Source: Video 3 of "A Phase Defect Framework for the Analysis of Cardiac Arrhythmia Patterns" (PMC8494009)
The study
The authors analyse electrical activation patterns in simulations and in isolated Langendorff-perfused rabbit hearts during ventricular tachycardia, marking phase singularities (PSs, points around which all phases meet) and phase defect lines (PDLs, lines where phase changes abruptly).

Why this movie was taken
It is one of the processed optical mapping recordings (six hearts in all; which heart is not stated). Two cameras image opposite sides of the epicardium, shown left and right; which is left or right ventricle is not labelled. Contraction was suppressed with blebbistatin. Top row: fluorescence normalised per pixel as transmembrane voltage, blue 0 to yellow 1. Bottom row: activation phase from the Hilbert transform, cyclic colours from 0 to 2π (blue at both ends). Overlays on both rows: grey line, wave front (voltage rising through 0.5); black line, PDL; circled + or −, counterclockwise or clockwise PS. Recorded at 1,000 frames per second; printed clock 501 to 601 ms, 1 ms per frame. No scale bar.

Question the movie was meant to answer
How does electrical activation travel over the ventricular surface during tachycardia, and where and for how long are PSs and PDLs detected?

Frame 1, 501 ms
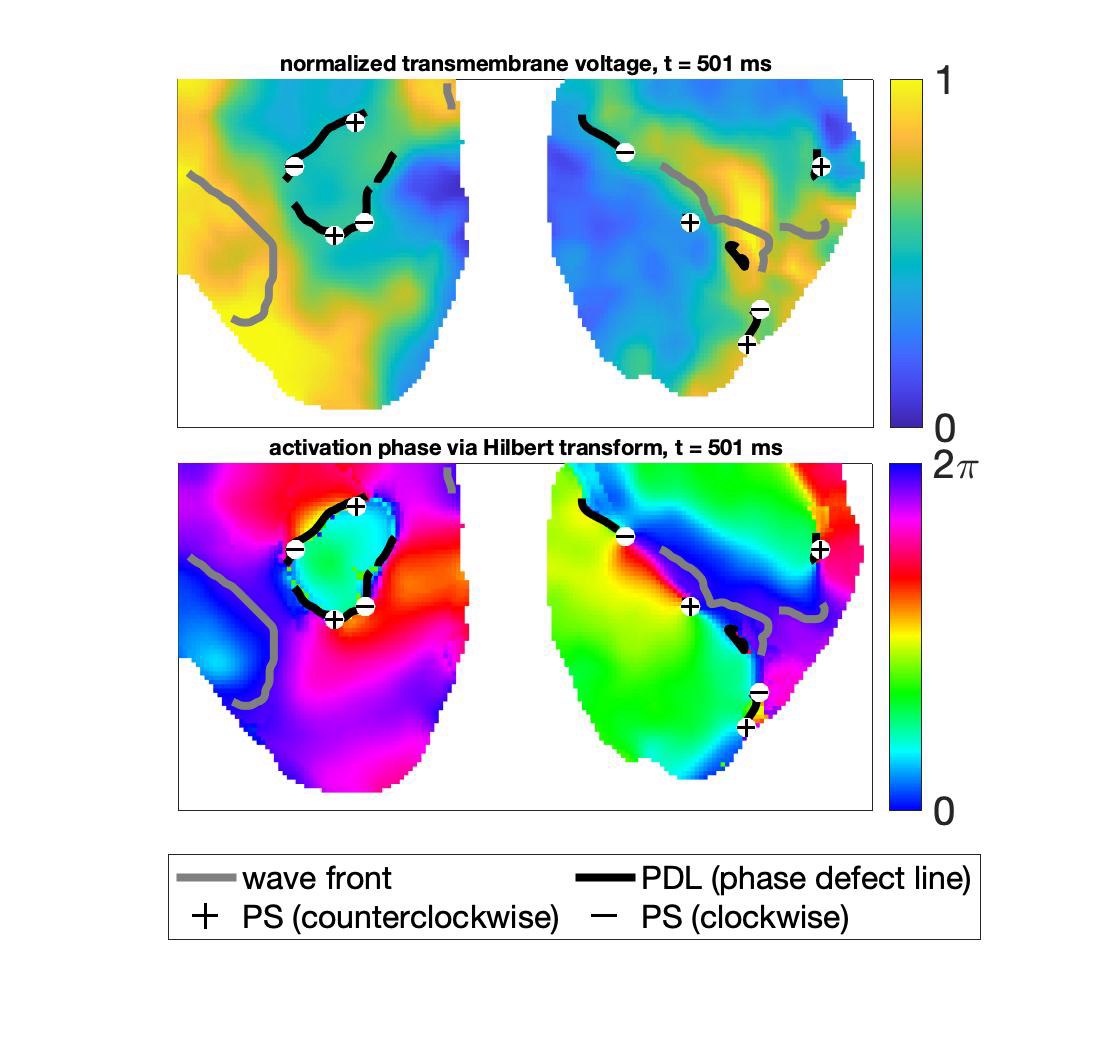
The system is the ventricular wall of an isolated, perfused rabbit heart. Its myocytes are coupled by gap junctions, so each cell's sodium-driven upstroke excites its neighbours, and the refractoriness that follows normally stops the wave turning back. In tachycardia, activation can instead circulate around blocked or still refractory tissue. With contraction suppressed by blebbistatin, the fluorescence mainly reports voltage. The recording asks where waves travel, and whether their pivots are points (PSs) or extended lines of conduction block (PDLs).

At 501 ms the ventricles are far from synchronous. In the left view, one flank and the apex are depolarised while the opposite flank is near rest. A basal-central island is out of step with its surroundings, edged by PDL segments carrying two PSs of each sign. Its voltage differs little from nearby muscle, so this could be true block or phase made unreliable by small signals.

In the right view, a depolarised band borders a large, mostly repolarised region reaching the apex. Phase order suggests the band is advancing toward that region, with recovering tissue behind it at the base, though one frame cannot prove direction. PSs and short PDLs lie along this border, where late-recovering cells probably hinder conduction. Sustained rotation is not yet shown.

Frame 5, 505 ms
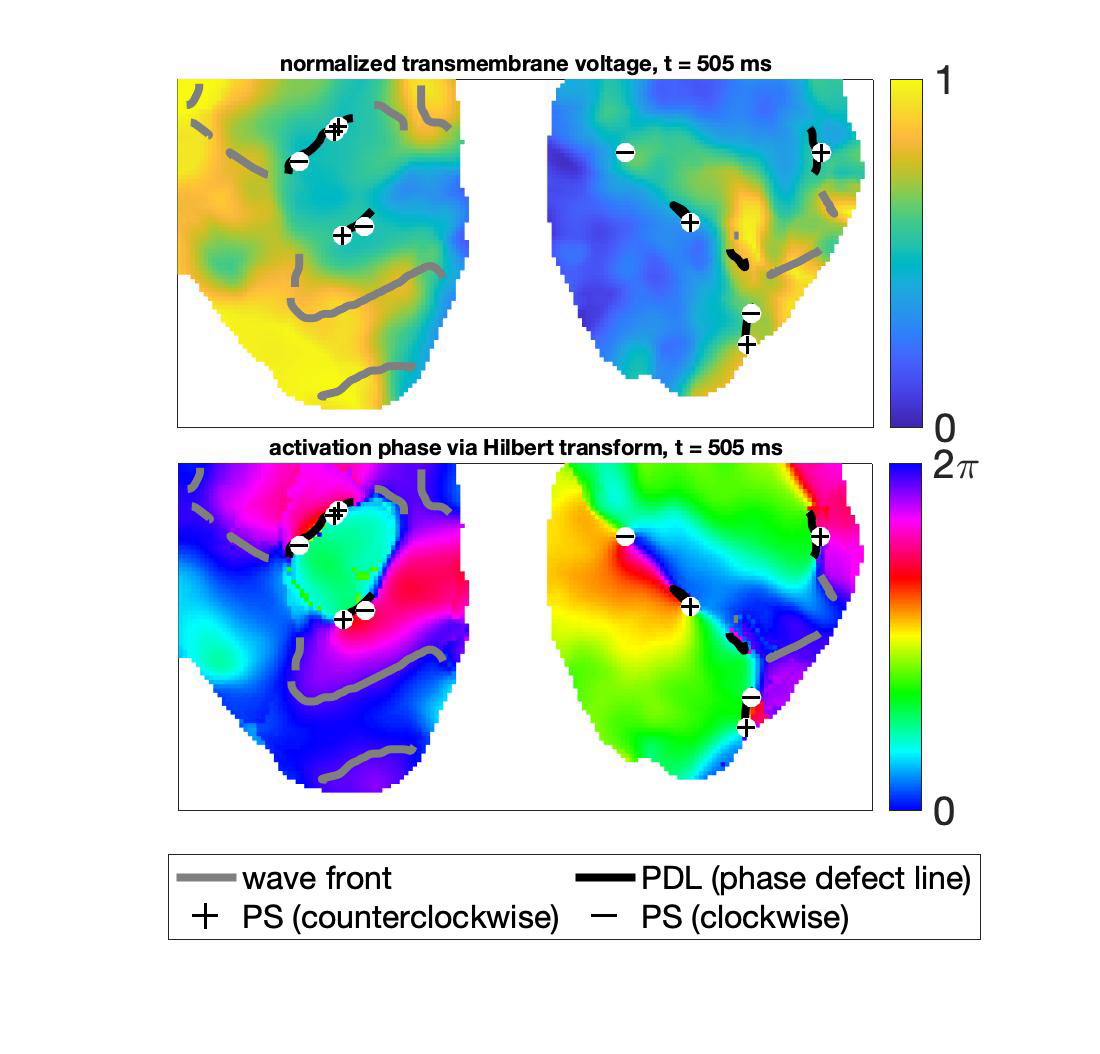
In the left view, the muscle between the early flank and the apex activates almost together. The flank's front extends to the apex, and by 503 ms a separate activated site appears on the opposite flank. By 504 ms the two have merged, leaving one front facing the central island and another moving toward the apex. Joining across the ventricle this fast suggests a second wave arriving from unseen or deeper muscle, though small timing differences in already depolarised tissue could mimic it. The early flank has begun to repolarise.

The island barely changes phase while its neighbours advance, so the phase gap narrows and PDLs fade on its far-flank side. The basal PDL and both PS pairs persist.

In the right view, I correct my earlier reading: the band did not advance. Its front broke up along the border while the adjoining muscle stayed repolarised, consistent with block; activation progressed instead toward the apex along the outer flank. PSs hardly moved, so rotation remains unshown.

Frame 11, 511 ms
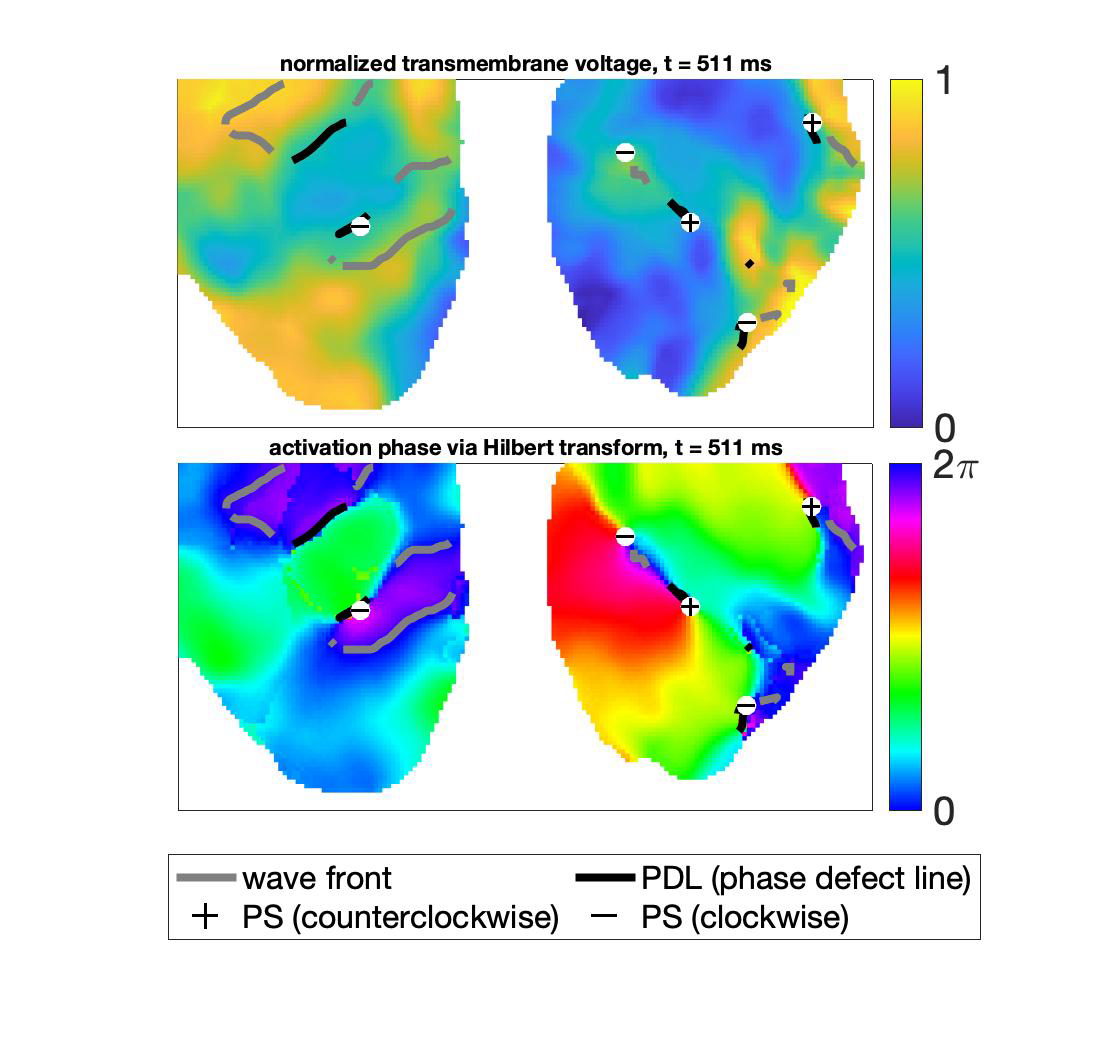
In the left view, the remaining unexcited far-flank muscle is being activated from two sides. The apex finishes activating by 507 ms. One front climbs slowly from the apical side, while a basal front, which reorganises after two fronts meet at 506 ms, descends the same flank. Their approach predicts collision, since each leaves refractory tissue behind, and argues against simple one-way rotation around the island. Meanwhile the island and early flank keep repolarising.

The basal PDL outlasts its PSs: all disappear by 509 ms, yet the line and its abrupt phase step remain. The step could be block or still reflect small signals, but losing PSs alone doesn't show conduction resumed.

In the right view, activation continues apically along the outer flank and invades its basal edge, where an intermittently detected + PS shifts toward the base. The central − and + PSs stay put. Rested muscle beyond them advances in phase, and a tiny front appears beside the − PS from 508 ms, possibly early re-entry through the gap between them.

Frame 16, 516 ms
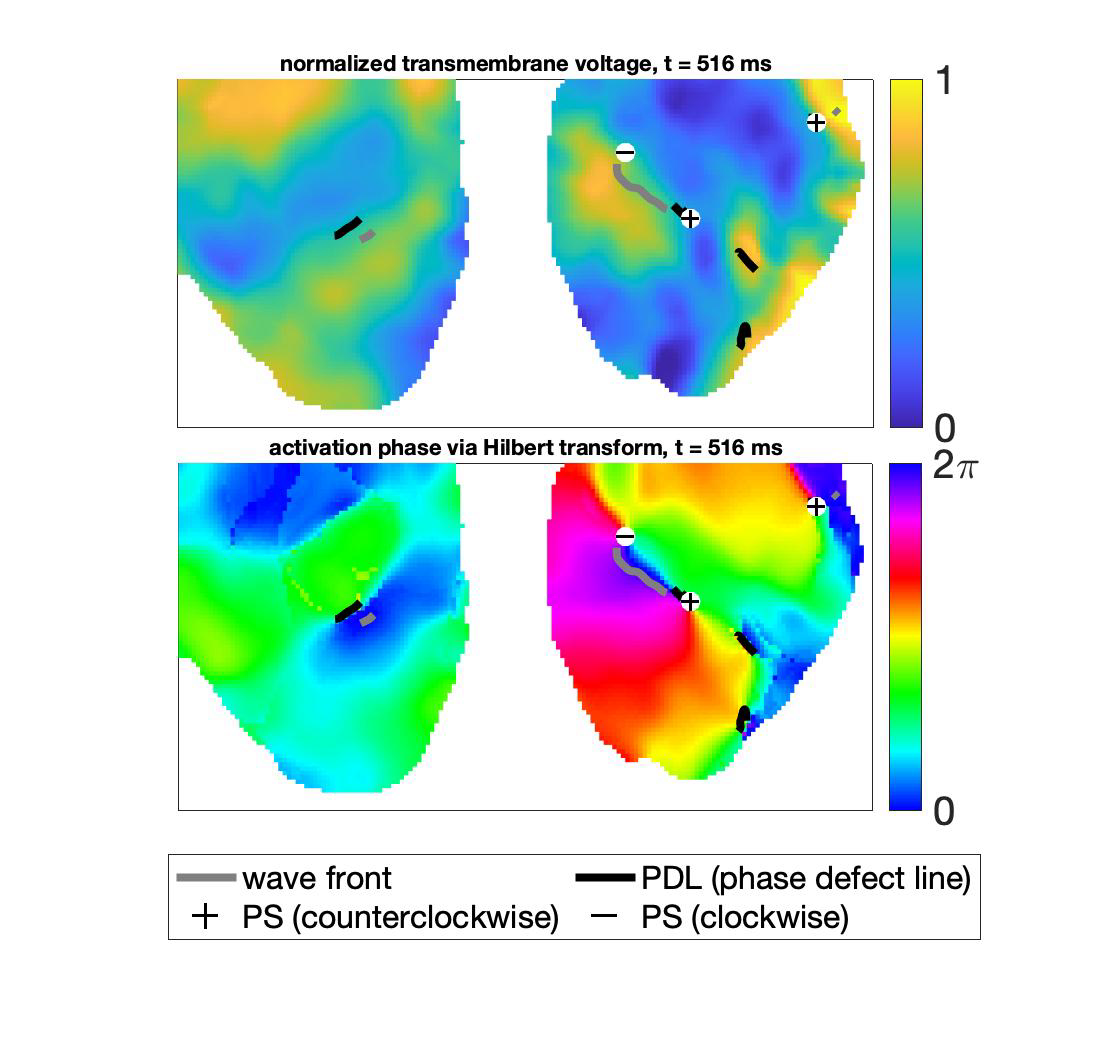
In the left view, the predicted collision happens. The apical and basal waves join at the far-flank edge by 512 ms, and the last unexcited pocket shrinks toward the island, leaving only a scrap of front at 516 ms. With refractory muscle all around, this activation dies out and repolarisation takes over, including at the apex. The basal PDL disappears by 513 ms. The PDL on the island's apical side persists, but its PS label changes sign before vanishing, so that PS is not a credible rotor.

In the right view, the early re-entry idea gains support. The front lengthens until it spans most of the gap between the nearly stationary central − and + PSs, and rested muscle beyond it depolarises. Phase order predicts spread toward that flank, then turning around both PSs in opposite senses, as in figure-of-eight re-entry, though no full turn is yet seen. A deeper wave surfacing here remains possible. The outer flank stays depolarised, separated from the repolarised centre by PDLs that probably mark delayed or blocked conduction.

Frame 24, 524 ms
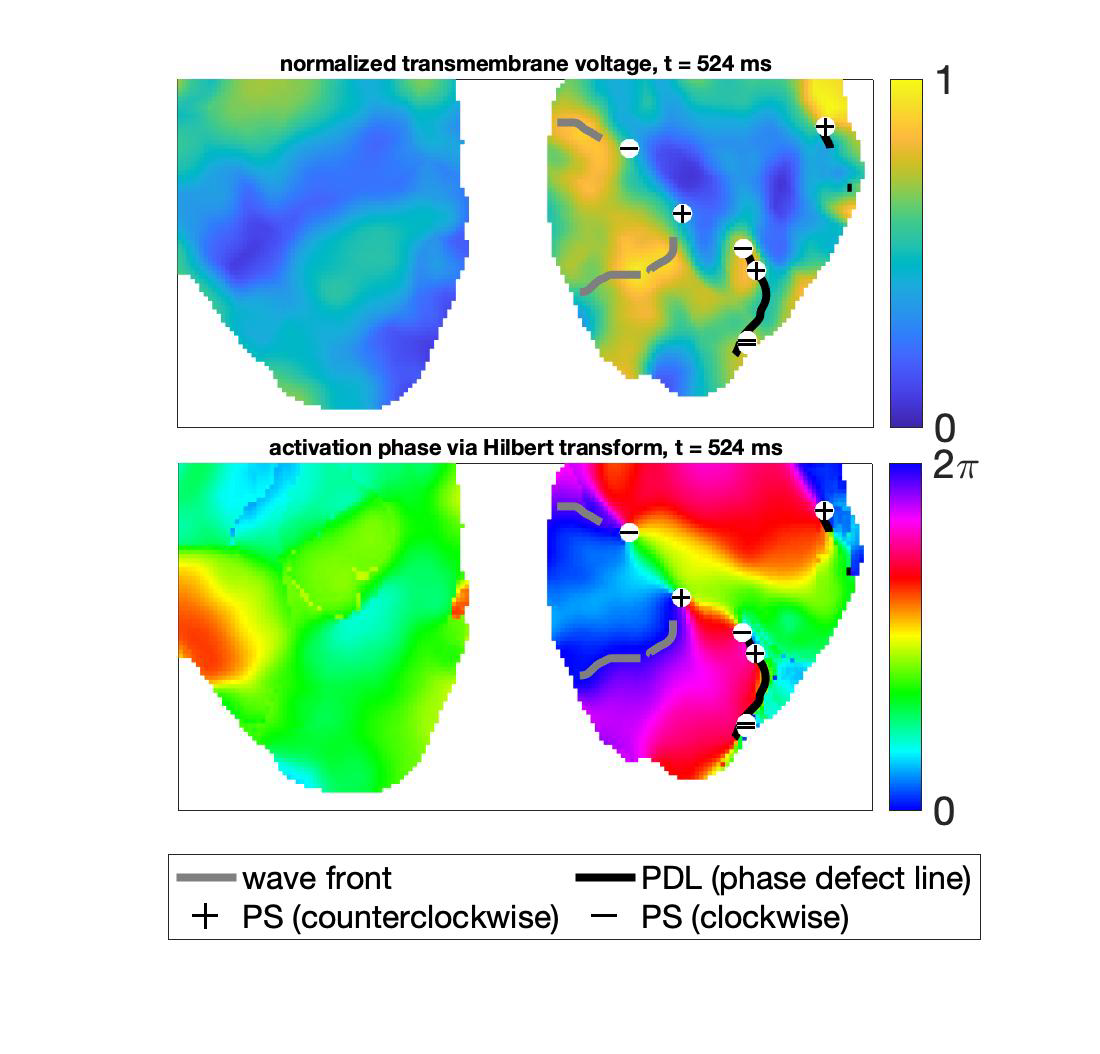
In the right view, the wave leaving the gap splits as figure-of-eight re-entry predicts. Its front bows toward the near flank and by 520 ms has reached the edge, leaving two arms. One swings clockwise around the central − PS toward the base, and the other counterclockwise around the + PS toward the apex. Both PSs barely move while the arms turn part-way, which strengthens the case for pivots, though neither circuit is complete. The drawn front lies near the local voltage peak, typically about 7 ms behind mid-upstroke, so depolarisation has already spread well apically of it.

The outer flank is repolarising as the neighbouring apical muscle activates. Between them, PDL fragments lengthen and join by 523 ms, probably because the wave meets refractory cells. PSs of both signs appear along this line from 521 ms, more likely detections on the phase step than separate rotors.

In the left view, repolarisation continues without fronts, and the last PDL is gone by 521 ms as the island falls nearly into step. The early flank is furthest through its cycle and may activate next.

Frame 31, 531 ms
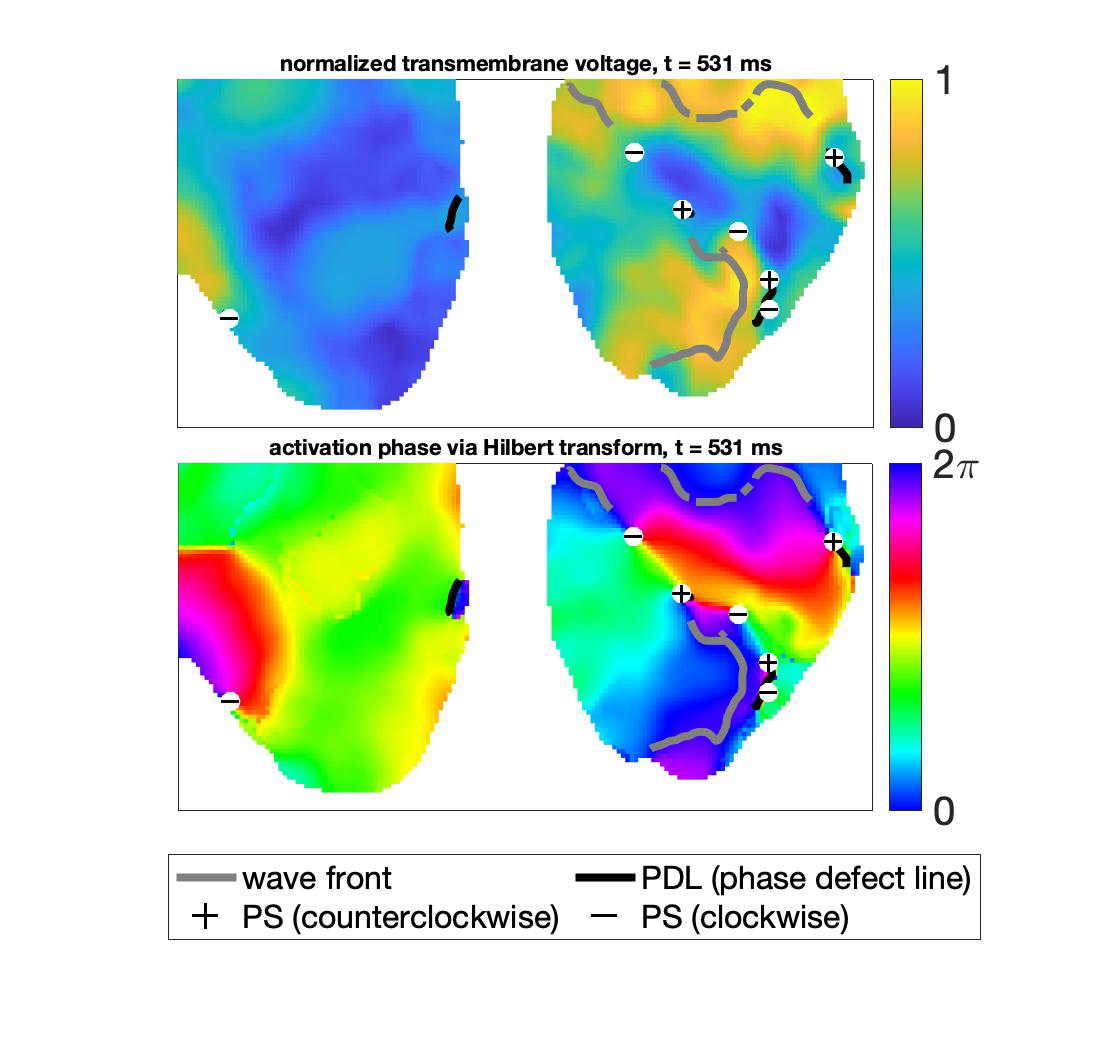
In the right view, the two re-entrant arms keep turning, but neither circuit closes. The counterclockwise arm pivots about the almost stationary central + PS, sweeps past the apex by 531 ms and presses against the outer flank. The PDL there shortens after 526 ms, probably because the phase gap narrows; the wave has not visibly crossed. The near flank, activated first, is repolarising.

The basal arm is less simple. Fronts enter at the basal edge, near the outer corner at 526 ms and centrally by 529 ms, ahead of the clockwise arm. Much of the base then depolarises, suggesting a wave arriving from unseen or deeper muscle rather than rotation alone. Phase order predicts spread into the rested centre, toward the gap.

In the left view, the early flank depolarises first, as expected, while muscle ahead of it rests and is probably excitable. The PDL on the far-flank edge and the intermittent − PSs at the margins are weak evidence for rotation.

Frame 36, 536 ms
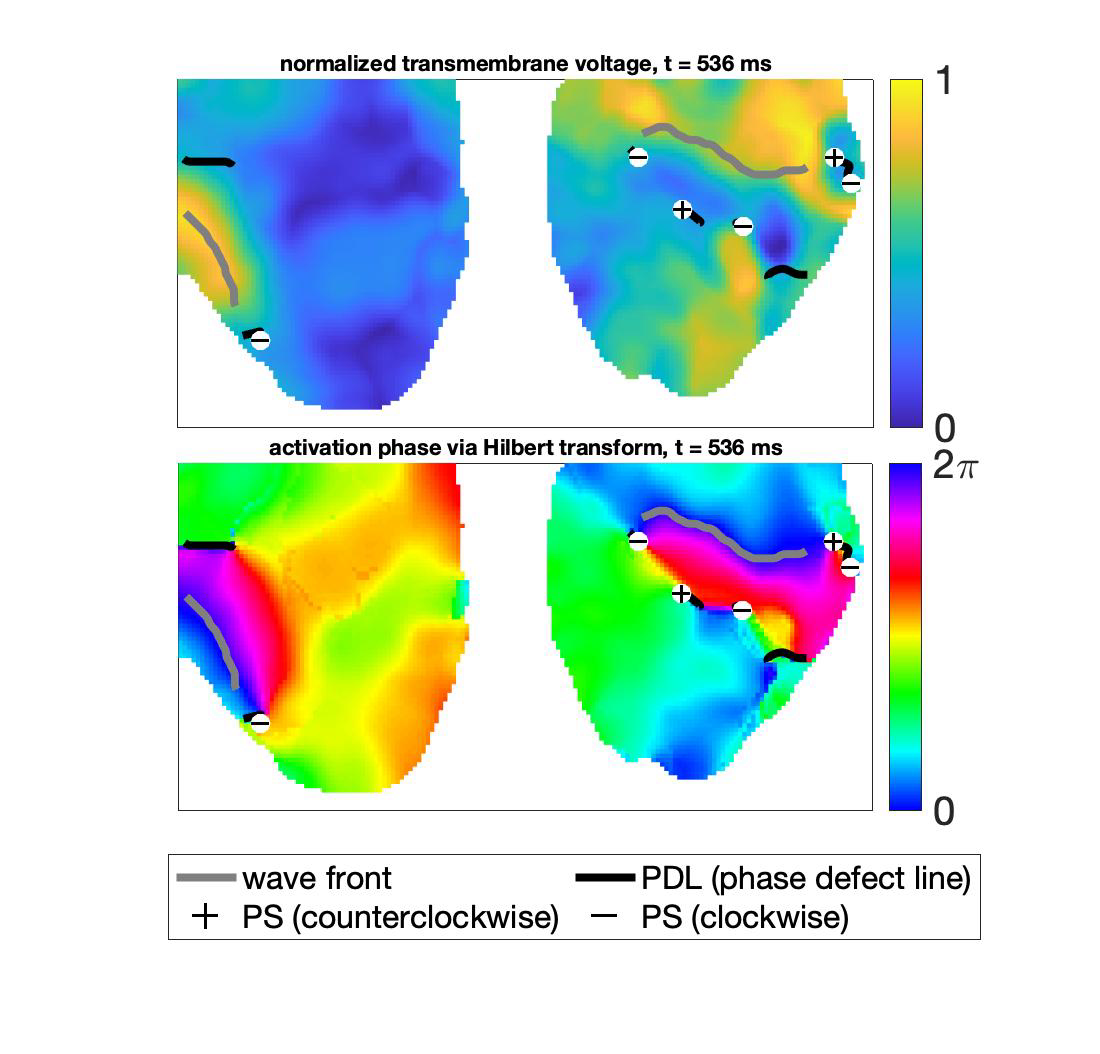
In the right view, the rested centre is now being approached from the base, while the apical arm stalls. The basal fronts merge by 533 ms into one wave moving toward the gap, its inner end beside the nearly fixed central − PS. This fits the clockwise circuit's return, now mixed with the basal arrival; depolarisation also extends down the outer edge.

The apical arm's drawn front breaks up and is gone by 534 ms without visibly invading the outer flank, and apical muscle starts repolarising. A PDL briefly links the central + PS to a neighbouring − PS at 534–535 ms, between depolarised apical muscle and the less excited centre. The + PS may therefore be one end of a block line rather than a point pivot. The outer-flank PDL shifts basally.

In the left view, the early flank's front moves inward. A basal PDL forms from 533 ms, perhaps where the wave meets incompletely recovered muscle, though its straight edge could come from phase processing.

